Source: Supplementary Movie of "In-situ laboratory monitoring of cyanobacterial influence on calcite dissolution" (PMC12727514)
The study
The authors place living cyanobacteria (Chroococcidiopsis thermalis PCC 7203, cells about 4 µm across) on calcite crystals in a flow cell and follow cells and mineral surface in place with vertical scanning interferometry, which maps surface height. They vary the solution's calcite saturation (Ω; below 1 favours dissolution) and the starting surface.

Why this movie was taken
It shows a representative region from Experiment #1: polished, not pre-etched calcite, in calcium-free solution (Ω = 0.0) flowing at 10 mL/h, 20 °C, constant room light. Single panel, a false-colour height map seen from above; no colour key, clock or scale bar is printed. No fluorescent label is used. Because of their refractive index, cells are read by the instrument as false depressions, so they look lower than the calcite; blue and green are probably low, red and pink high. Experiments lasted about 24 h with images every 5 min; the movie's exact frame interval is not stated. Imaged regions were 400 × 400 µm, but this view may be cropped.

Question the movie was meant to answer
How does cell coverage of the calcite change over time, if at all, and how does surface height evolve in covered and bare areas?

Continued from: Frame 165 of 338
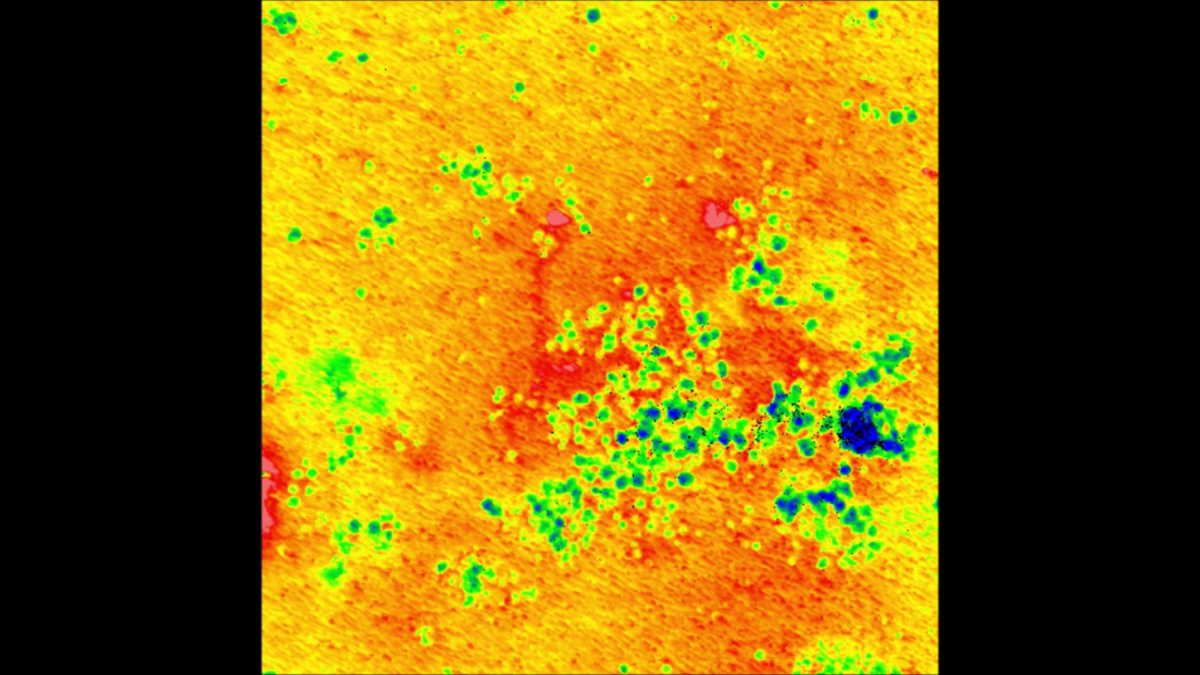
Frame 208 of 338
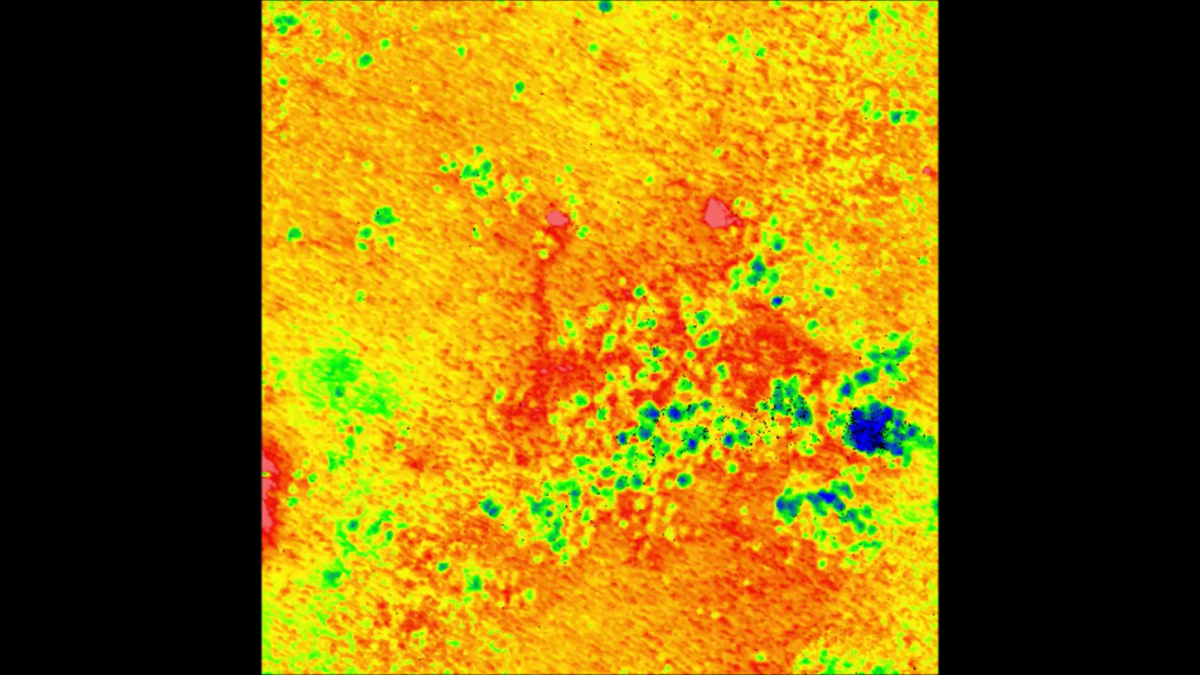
The community still holds its overall footprint, but the dense cluster reorganises and many cells read shallower in place. Over about 3.6 hours (at 5 minutes per frame), the cluster's core first changes shape, then, mostly between frames 196 and 204, loosens and regroups roughly one cell width farther from the main aggregate. The detached remnant below it barely moves. This pattern suggests local slippage within a polymer-bound mass, probably under flow, rather than growth.

Elsewhere, one deep cell between the cluster and remnant gives way to two fainter readings, and a few small groups near the upper left are displaced or replaced. Paler aggregate cells and a diminished lower-left clump could reflect loss of stacked cells, optical change, or bare calcite retreating around them.

Coarser mineral texture appears near the upper right, weakens, then returns and also affects the lower left. That reversal favours variable measurement over sudden etching. The contrast between higher calcite around the aggregate and lower calcite farther away behaves differently: it grows steadily, by more than half. That fits slower dissolution near cells, although the raised zone includes bare mineral and takes in the ridge and high spots. No faceted pits have emerged.

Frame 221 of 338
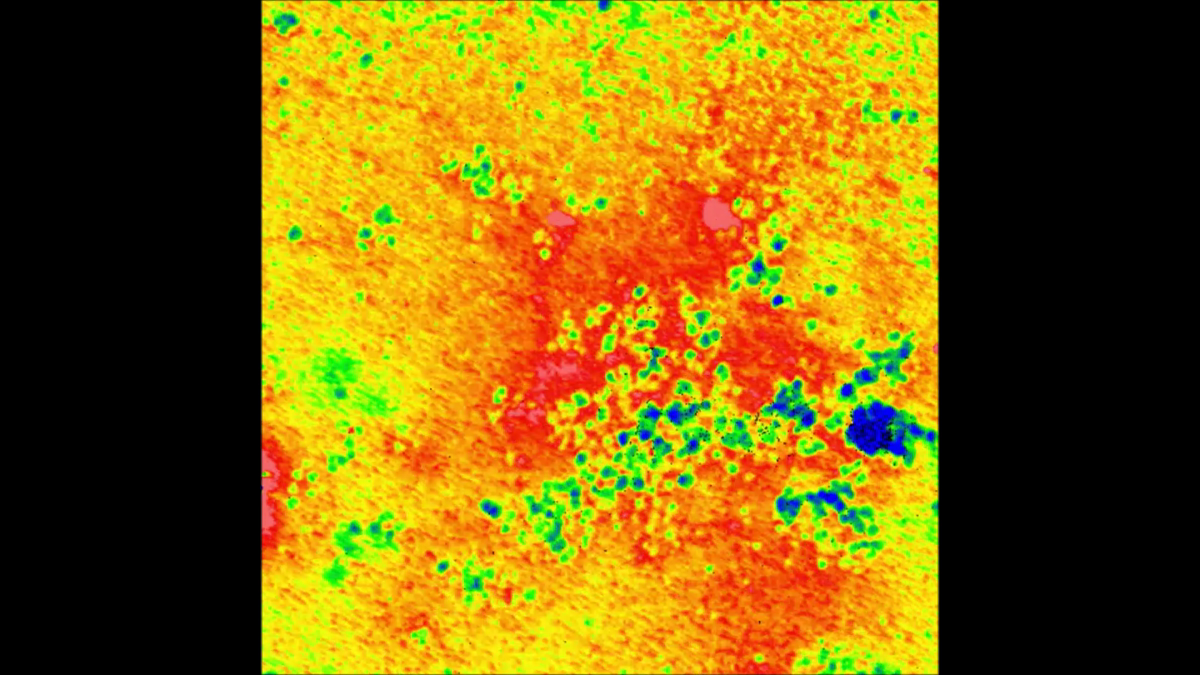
The attached community holds its footprint over these 13 frames (about an hour at 5 minutes each), with most of the aggregate, the dense cluster and its remnant fixed in place. The cluster's core fills out slightly as intermediate readings at its rim become deep. Its cells may be packing or stacking within their polymer, but many aggregate cells also read deeper in the last frame, so part of this is probably map contrast. That return of depth at the same sites weakens my earlier suggestion that paler cells meant lost stacked cells.

Next to the smaller high spot, a few loose cells shift early and then stay put, probably through passive slippage.

Calcite around the aggregate and straight ridge now stands higher relative to the outer surface. Slower dissolution near cells could produce this, but the rise includes bare mineral and fluctuates between frames. The coarse texture also wanders from one region to another, which fits measurement variation better than etching, so protection by cells remains unproven.

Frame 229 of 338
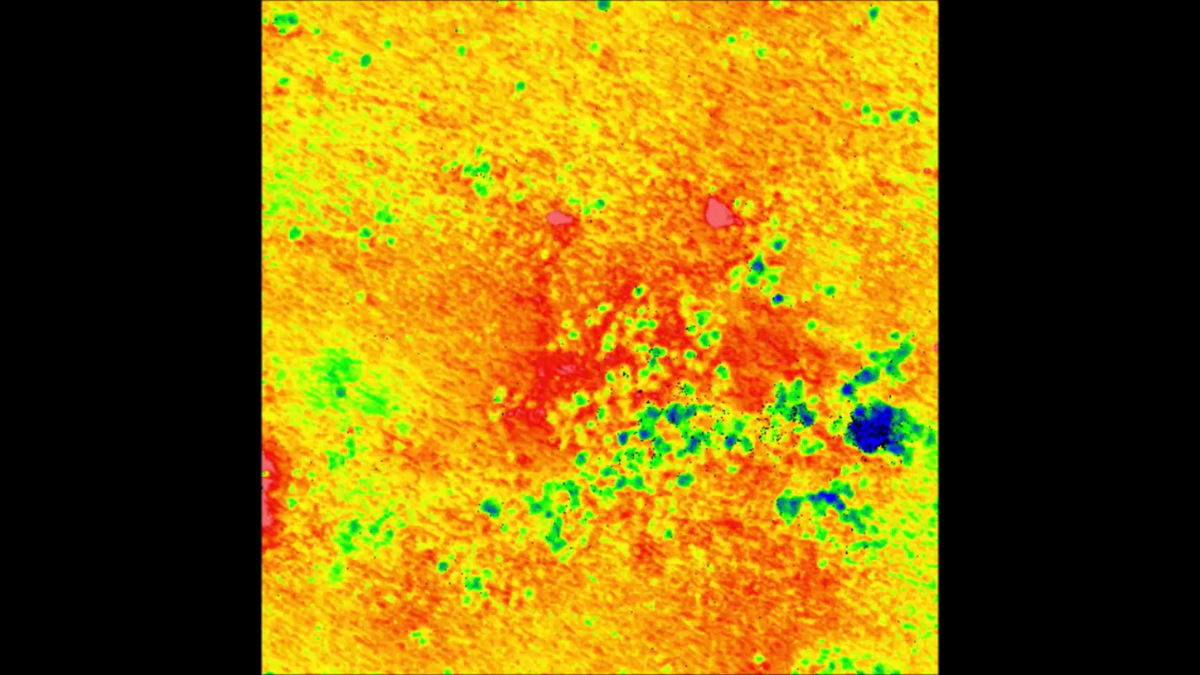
The community is essentially static over these eight frames (about 40 minutes at 5 minutes each). The aggregate, dense cluster, detached remnant and most outlying groups keep their positions, so attachment, probably by sheath and polymer, still withstands the flow.

Cells read shallower at the same sites, most abruptly in the last frame, and the faintest ones beside the smaller high spot and near the left ridge become hard to recognise. Because this fading is widespread and missing points increase among crowded cells, poorer measurement explains it better than detachment. The dense cluster's outer tail also pales, but its core stays deep, so the mass has probably not dispersed.

Calcite near the aggregate stands out less from the outer surface than it did at frame 221, but this contrast jumps up and down from one frame to the next, so two single frames cannot show a real change. Even now it is about twice what it was before the upheaval at frame 122. The slow rise therefore survives this scatter and still fits slower dissolution near cells without proving it. The coarse texture again moves and fades, while the slanted grain and high spots persist without distinct pits.

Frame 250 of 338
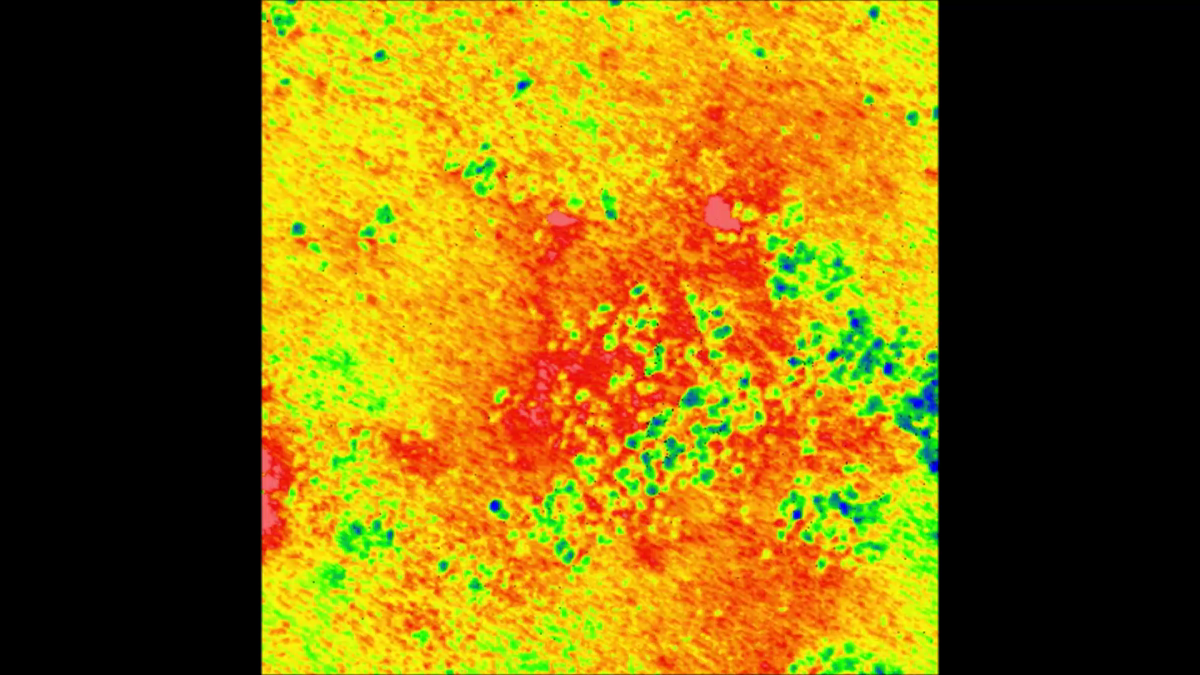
The dense cluster has broken apart and its cells have spread, the third major upheaval after those at frames 33 and 122. Cells held almost still through frame 249, then rearranged within a single frame (about 5 minutes at the assumed interval), far too fast for division. Deep-reading cells now lie at the right margin, and broad, open groups cover formerly bare calcite above them. The remnant below loosened nearly in place, and the aggregate's near flank regrouped. Because the high spots and ridge stayed fixed, the cells moved, not the view. A flow surge or passing bubble probably overcame their polymer bonds, though neither is seen and, unlike the first two upheavals, no lost reading came just before it.

Many crowded patches with missing points now resolve into separate cells, supporting the idea that they were stacked. Cells can thus cover new ground locally without growth.

Calcite uncovered where the cluster had sat since frame 122, more than ten hours, reads close to its surroundings, with no obvious pit or clearly raised footprint. Any effect of that cover on dissolution was therefore too small to recognise here.

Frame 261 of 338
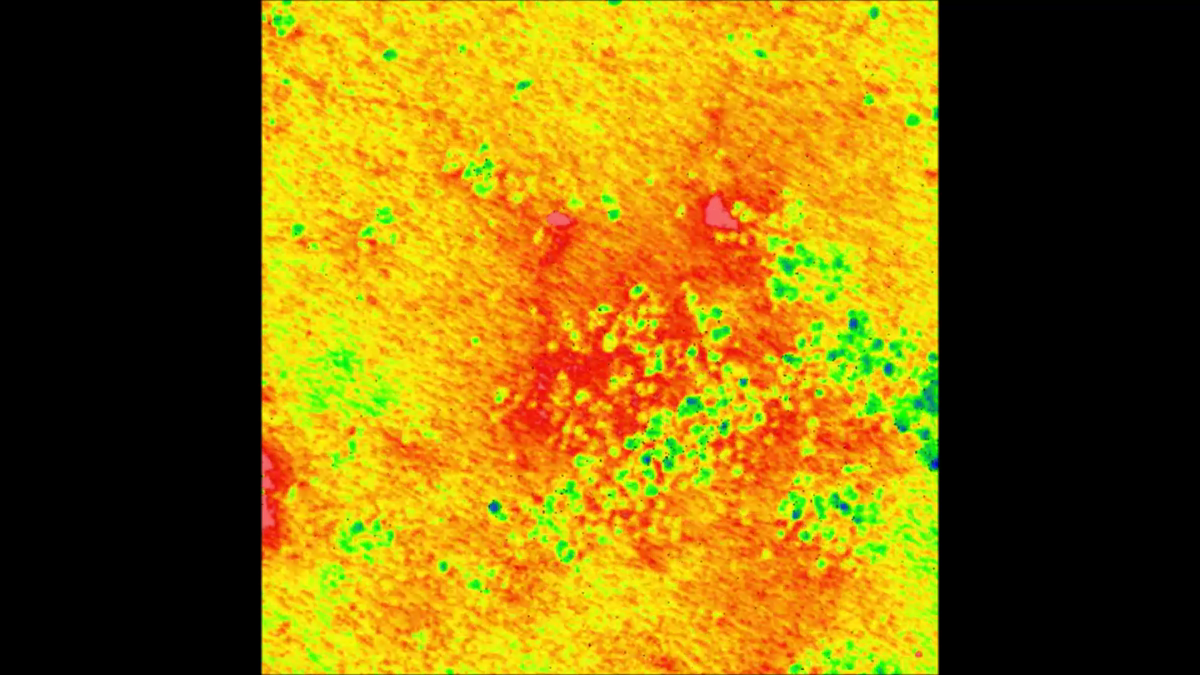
The cells have re-anchored after the third upheaval. Over 11 frames (about 55 minutes at 5 minutes each), the spread groups near the right margin, the loosened remnant and the main aggregate keep almost the same cell-by-cell arrangement. Polymer contacts probably held or re-formed quickly, so the new layout persists under ordinary flow. One isolated cell or small packet at the upper left creeps about a cell width over bare calcite, probably dragged by flow, since this species does not glide.

Many cells end up reading shallower, but their depth rises and falls together across the field, deep again two frames before the end. Growth, death or cell loss would not reverse like that, so this is measurement variation.

A broad, diffuse low patch on the left calcite stays put while the coarse texture elsewhere fades. It has been there since the first frame, so it is probably a hollow in the starting surface rather than a new product of dissolution, and its apparent depth swings with that of the cells. Neither newly covered nor newly exposed calcite shows a distinct effect of cells.

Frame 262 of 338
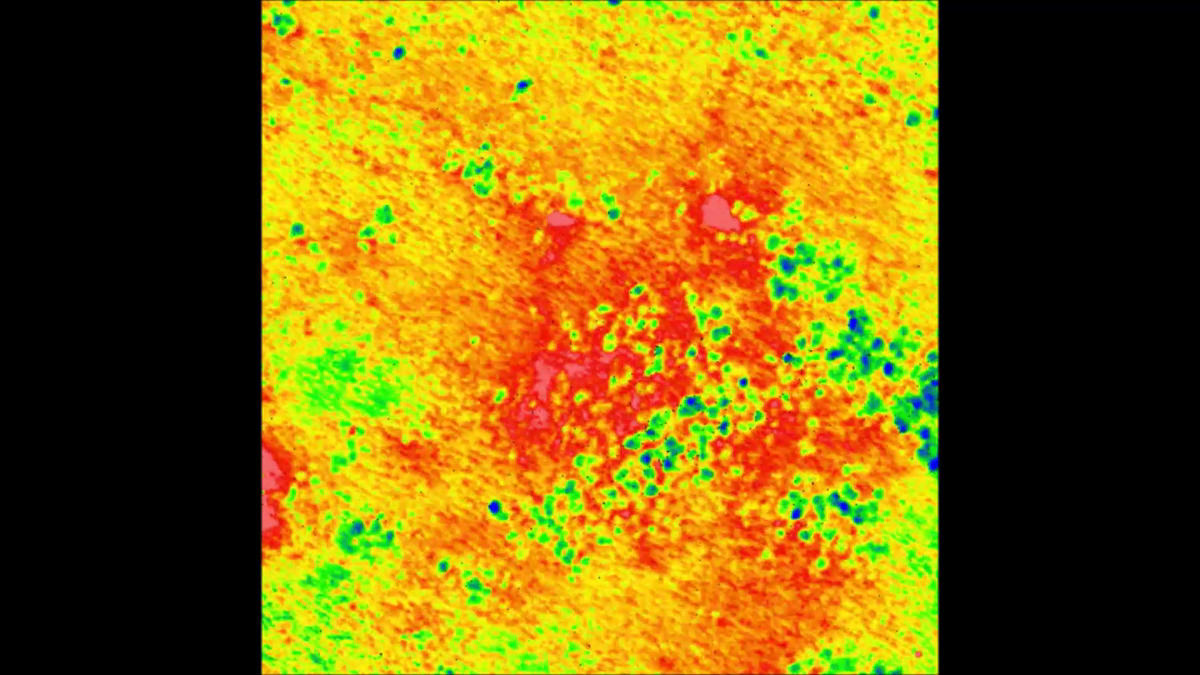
The cells and calcite keep the same arrangement over this single frame (about 5 minutes at the assumed interval). The main aggregate, the spread groups near the right margin and the loosened remnant match almost cell for cell, so their attachment, probably through sheath and polymer, still holds. The one clear movement is the isolated cell or packet at the upper left, which slips about another cell width over bare calcite while its neighbours stay put. That fits a weakly held cell dragged by flow.

Cells across the field read deeper together, while calcite around the aggregate reads higher. This rapid widening of the height range is probably measurement variation, since cells cannot grow, nor calcite rebuild, so fast in calcium-free flow. The low patch on the left calcite also deepens, but in step with the cells, so this is not evidence of a burst of dissolution. Its fixed position still allows a real shallow hollow.

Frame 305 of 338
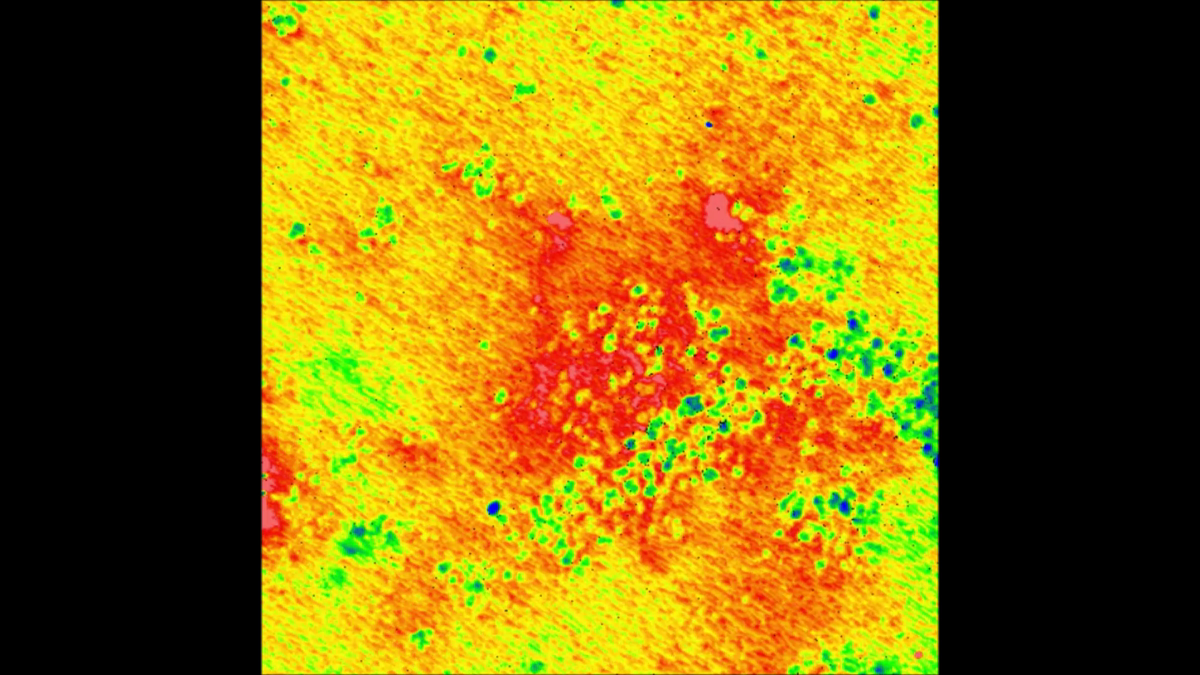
The community stays anchored for another 3.6 hours or so (at 5 minutes per frame), with no spreading or visible division. The main aggregate, the loosened remnant and the spread groups at the right margin keep nearly the same cell-by-cell layout, so polymer contacts made after the third upheaval appear durable.

The exceptions are single cells. What is probably the same loose cell at the upper left moves rightward by six or seven times its own width, creeping at first, then resting for about an hour, then covering more than two thirds of the distance in one jump between frames 295 and 296. This stop-and-go path fits flow dragging a cell between weak attachments. One deep cell between the aggregate and the right-hand groups also shifts about a cell width.

The calcite's slanted grain is now sharper almost everywhere, consistent with slow etching along polishing marks, though the fading coarse texture also makes it easier to see. The low patch on the left reads shallower than at frame 262, but its depth swings back and forth on the way, so this is measurement variation over a hollow present from the start. A tiny, fixed deep spot above the larger high spot could be a small pit, but a particle or misread height is equally possible.

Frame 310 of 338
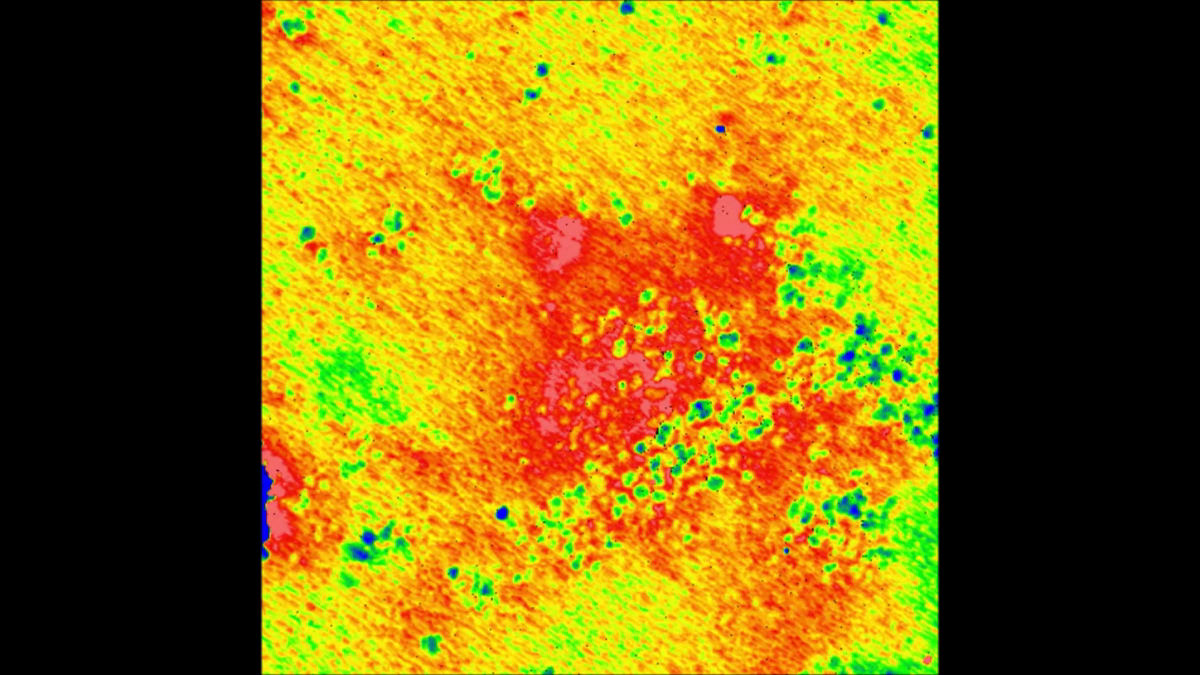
The community stays anchored while one weakly held cell continues its downstream journey. The aggregate, remnant and right-hand groups keep their layout over these five frames (about 25 minutes at 5 minutes each), once a sideways shift of the whole view by about a cell width, between frames 306 and 307, is allowed for. The loose cell, or small packet, at the upper left advances about three cell widths in two jumps separated by a pause, ending beside a small clump that barely moves, with calcite still showing between them. That fits flow dragging it between weak attachments; whether the clump's polymer will trap it is unknown.

The smaller high spot broadens abruptly in the same step as the view shift, then holds. Heights inside the aggregate rise, many cells read deeper, and the high spot at the left edge turns partly to the lowest readings in that step too. Calcite cannot build up like that in calcium-free flow, so a changed measurement after a nudge or refocus is the likeliest cause, with a deposited particle a weaker possibility.

Faint cells inside the aggregate become harder to recognise as heights there rise, so their loss is not established. The slanted grain persists without a recognisable footprint of individual cells.

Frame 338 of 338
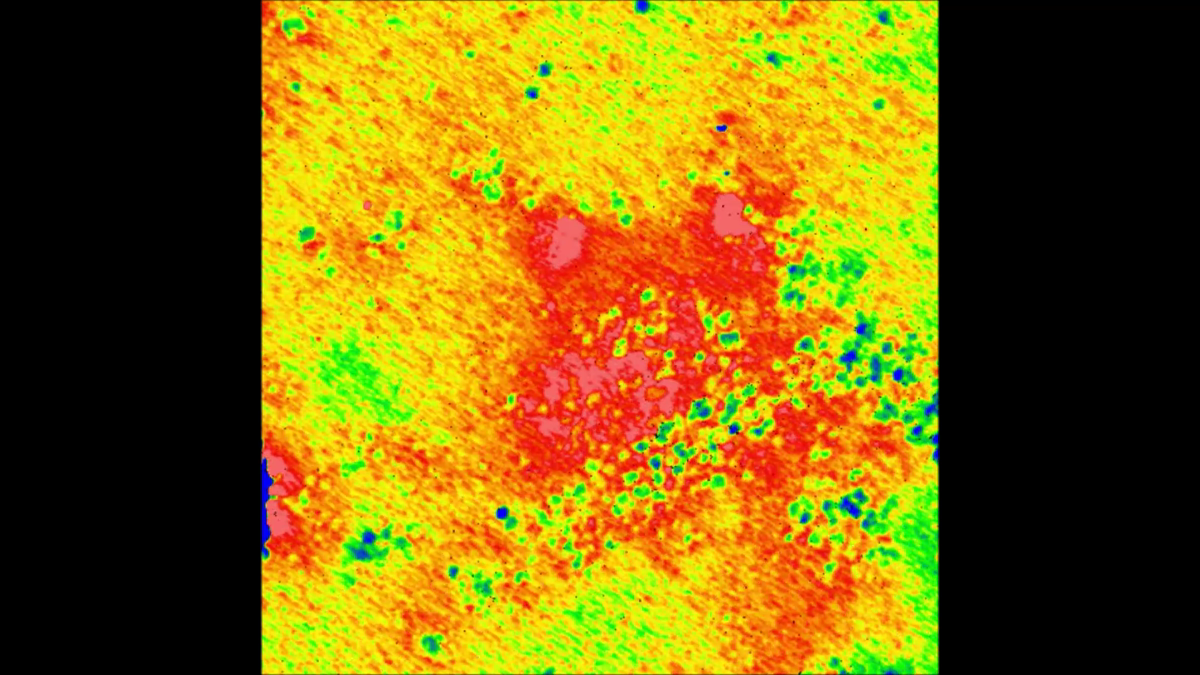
The community ends anchored, with only individual cells coming and going over these 28 frames (about 2.3 hours at 5 minutes each). The travelling cell at the upper left has stayed beside the small clump throughout, about a cell width clear of it, so its drift has stopped without visible contact; a stickier spot or unseen polymer could be holding it. Another isolated cell at the top edge jumps about two cell widths the same way between frames 324 and 329, again fitting flow drag. One near the upper right margin vanishes between frames 319 and 324, probably washed off. A deep reading appears late in the main aggregate's near flank, perhaps a cell caught on top of others, since it is too sudden for growth.

Across the movie, coverage changed mainly through three abrupt redistributions, with no recognisable division. Calcite kept its sharpened grain, consistent with slow etching. The area around the aggregate ends higher relative to distant calcite than at any earlier stage, the end of a slow rise. That could mean slower dissolution near cells, but the zone includes bare mineral and the right-hand groups, there only since frame 250, sit on lower calcite, so protection remains unproven.

